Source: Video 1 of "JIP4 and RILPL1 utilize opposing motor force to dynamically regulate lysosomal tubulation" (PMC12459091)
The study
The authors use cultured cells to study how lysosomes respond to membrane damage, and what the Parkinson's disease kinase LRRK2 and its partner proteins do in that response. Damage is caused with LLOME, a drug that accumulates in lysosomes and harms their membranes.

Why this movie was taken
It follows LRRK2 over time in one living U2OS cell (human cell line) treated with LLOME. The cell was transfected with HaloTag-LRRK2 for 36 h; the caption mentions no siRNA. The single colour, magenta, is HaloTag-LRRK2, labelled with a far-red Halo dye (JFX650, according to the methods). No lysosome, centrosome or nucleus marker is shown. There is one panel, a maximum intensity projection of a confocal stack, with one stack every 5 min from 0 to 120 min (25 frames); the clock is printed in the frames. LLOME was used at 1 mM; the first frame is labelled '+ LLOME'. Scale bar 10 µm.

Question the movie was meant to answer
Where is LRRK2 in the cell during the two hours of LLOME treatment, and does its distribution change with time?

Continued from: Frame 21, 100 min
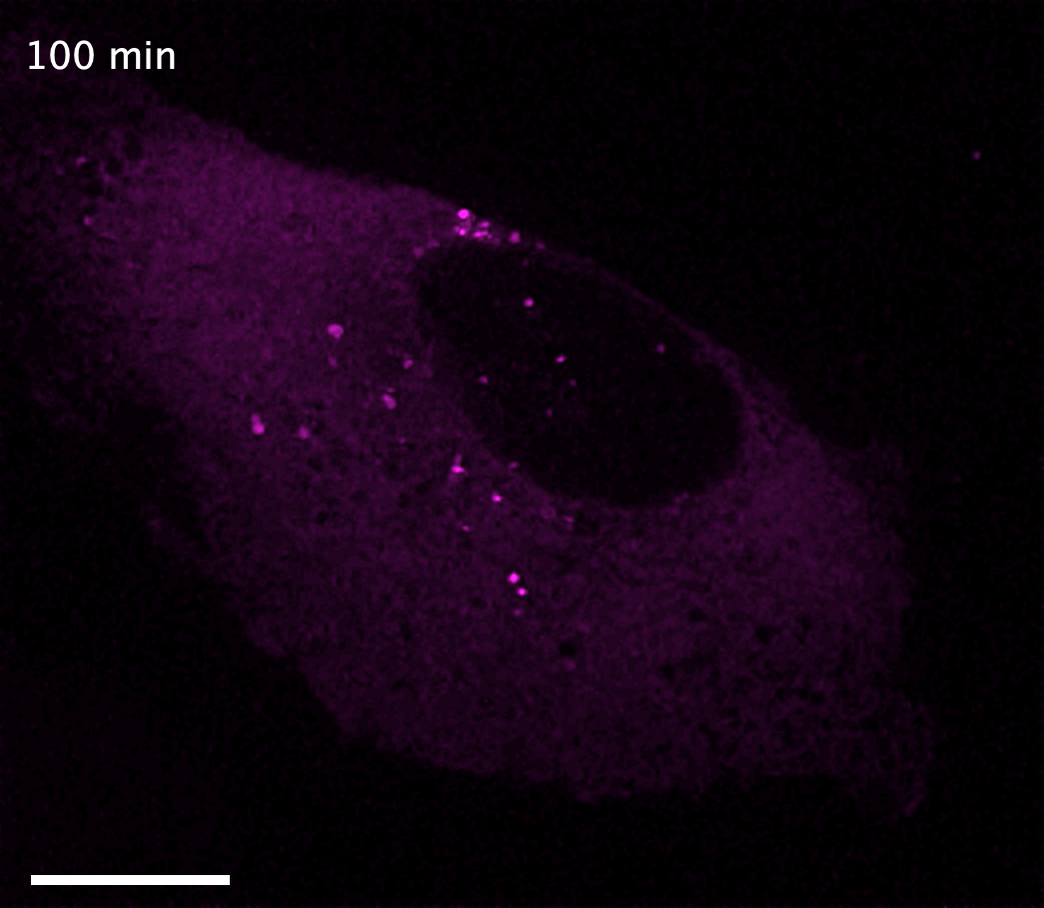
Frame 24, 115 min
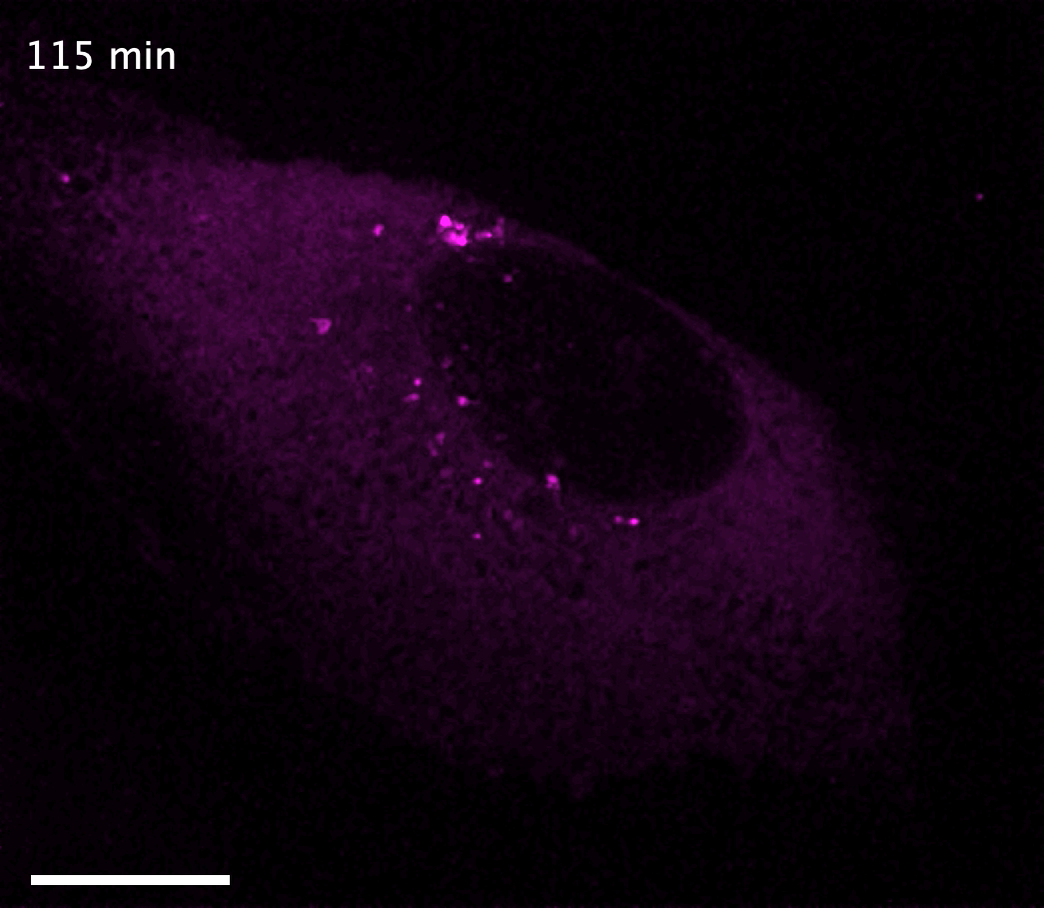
LRRK2-coated membranes keep collecting at the nuclear tip, and by 115 minutes the cluster there is the dominant bound pool. Its spots are still separate at 105, rearrange at 110, then merge into a denser, brighter mass with a few outliers. JIP4-linked dynein transport toward the centrosome, or tethering of vesicles, could pack them this way; fusion cannot be judged. Spots farther out at 100 largely disappear while others line the nuclear edge. A pair that seems to travel together moves about 4 µm in five minutes, then settles by that edge, so gathering is not limited to one site.

The ring that had travelled inward stays almost still, but at 115 it becomes angular with a short extension, perhaps membrane being pulled out; one frame cannot settle it. Another ring, over the nucleus at 105 and 110, is gone by 115: it may have shed LRRK2 or left the imaged volume. Brief tails elsewhere also fail to persist. Cytosolic LRRK2 remains abundant.

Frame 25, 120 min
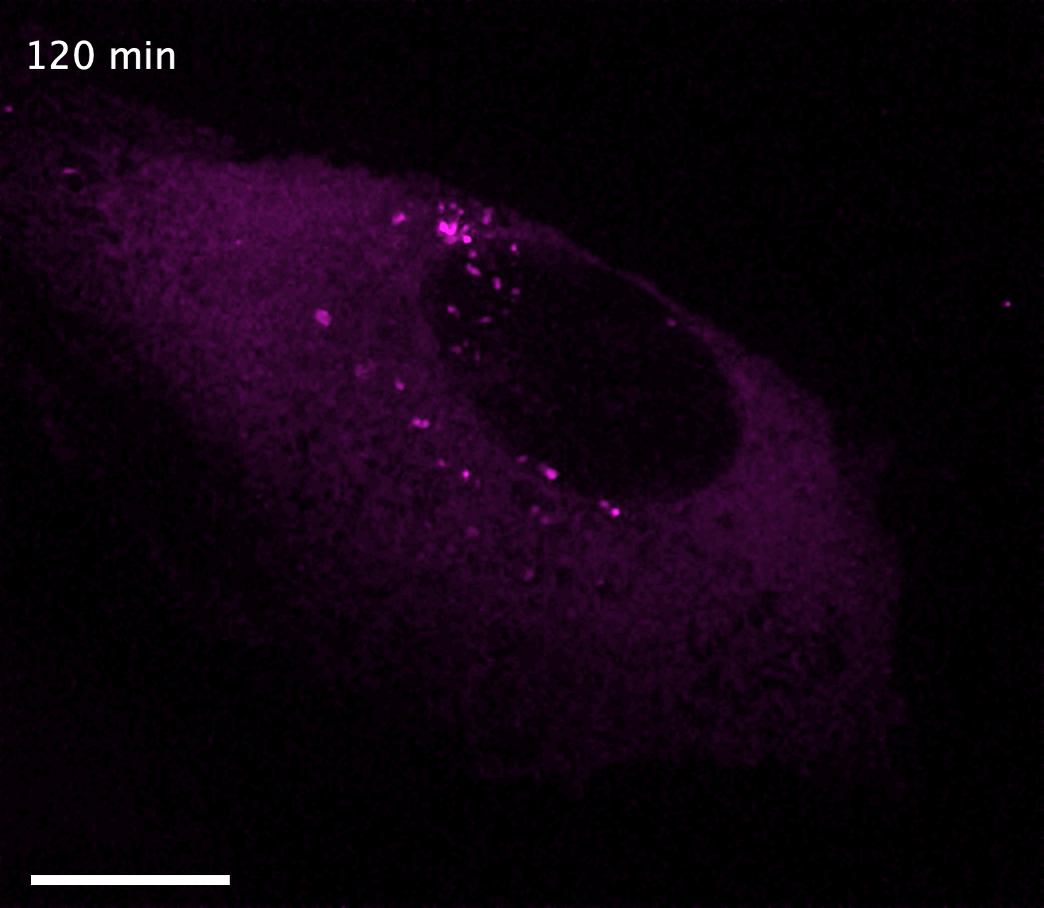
LRRK2 ends the two hours still on perinuclear membranes, but the mass at the nuclear tip loosens. A bright core remains with smaller spots around it, and about ten spots or short rods now extend up to 6 µm from it over the nucleus, where few were visible at 115. The core loses about a sixth of its LRRK2 signal while the total within 6 µm hardly changes, so spreading of vesicles out of the cluster fits better than LRRK2 falling off membranes. New coating, or vesicles brought into the stack by a small focus shift, could still contribute. If vesicles did leave, the packing was reversible gathering, rather than complete fusion.

The travelled ring, nearly stationary, is now a compact blob without its extension, so lasting tubulation there is unsupported. The pair at the nuclear edge persists with little movement.

Overall, cytosolic LRRK2 shows clear recruitment only after about 35 minutes, then a perinuclear bias with continued rearrangement. Most stays soluble. Lysosomal identity, centrosomal destination and dependence on LLOME remain inferences without markers or an untreated control.

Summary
LRRK2 cycles between a soluble pool and membranes. In other work, LLOME damages lysosomes within minutes [PMC7224388]. Active Rabs then recruit LRRK2, and the Rabs it phosphorylates hold more kinase on the membrane [PMC9576273] and bring in JIP4, which links vesicles to motors and tubules.

In this cell, LRRK2 is an even cytosolic haze excluded from the nucleus at 0 min and remains so to 30 min, with only a few specks. One of these stays beside dark vesicle-like gaps and about doubles its signal at 30 min, probably the first forerunner. The outer cytoplasm thins or leaves the imaged depth from about 20 min. Bright spots number about four at 35 min and fifteen to twenty by 45 min, scattered through the cytoplasm. A distant ring, closed by 50 min, shows LRRK2 probably coating a vesicle's limiting membrane; it contracts from about 1.1 to 0.7 µm between 45 and 85 min, then apparently moves inward about 12 µm by 95. By 70 min many spots line the nuclear edge and fewer lie far out. A group at the nuclear tip, first seen at 60 min, tightens by 95–100, holds about half the bound signal by 115 and loosens at 120. One site by the nucleus takes tubule-like shapes from 75 to 85 min. Bound spots still account for only about 2% of the cell's signal at the end.

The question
LRRK2 is almost entirely cytosolic for the first half hour (0, 15 and 30 min). A small share then moves onto discrete vesicle-like structures from about 35 min, convincingly by 45. These are scattered at first, gain a perinuclear bias by 70 min, and concentrate most strongly at the nuclear tip from 95 to 120 min, although some remain elsewhere. From about 70 min the number of bright spots changes little, so much of the later gain is in the signal gathered at the tip.

The movie therefore answers clearly that the distribution changes in this cell, and when. It answers only partly where LRRK2 goes: without markers, neither lysosomes nor the centrosome can be identified. Companion movies show JIP4 on rings of similar size after LLOME, which makes lysosomes likelier but does not identify these. One cell without an untreated control cannot show that LLOME caused the change or how typical its timing is.

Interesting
1. Recruitment is selective. From 50 min a closed LRRK2 ring sits near dark vesicle-like gaps that stay unrimmed. The gaps may be undamaged, lack the right Rabs, or not be lysosomes. I am confident of the difference, not its cause. Imaging LRRK2 with LAMP1, galectin-3 and Rab8, Rab10 or Rab12 would separate these.

2. One vesicle apparently keeps its LRRK2 for over 40 minutes, contracts by about a third to 40% in apparent diameter as its rim brightens, then travels inward in steps and pauses. Early brightening is thus mostly concentration of the coat, with more LRRK2 added after 60 min. Membrane removal by tubules or loss of volume could cause the contraction, and dynein the travel. Confidence in the contraction is good, although blur limits the absolute size; confidence in the journey is moderate, because identity rests on size and position across five-minute gaps. Imaging every few seconds with a membrane marker, with JIP4 or dynein inhibited, would test both; FRAP would show whether LRRK2 on the ring exchanges.

3. The nuclear-tip cluster packs by 115 min and loosens at 120, with small spots and rods appearing over the nucleus while the local LRRK2 total hardly changes. This suggests reversible tethering, or budding of LRRK2-bearing carriers. Confidence is low; focus shift or new recruitment could contribute. Fast volumetric imaging with lysosome and centrosome markers, including LLOME washout, would test it.

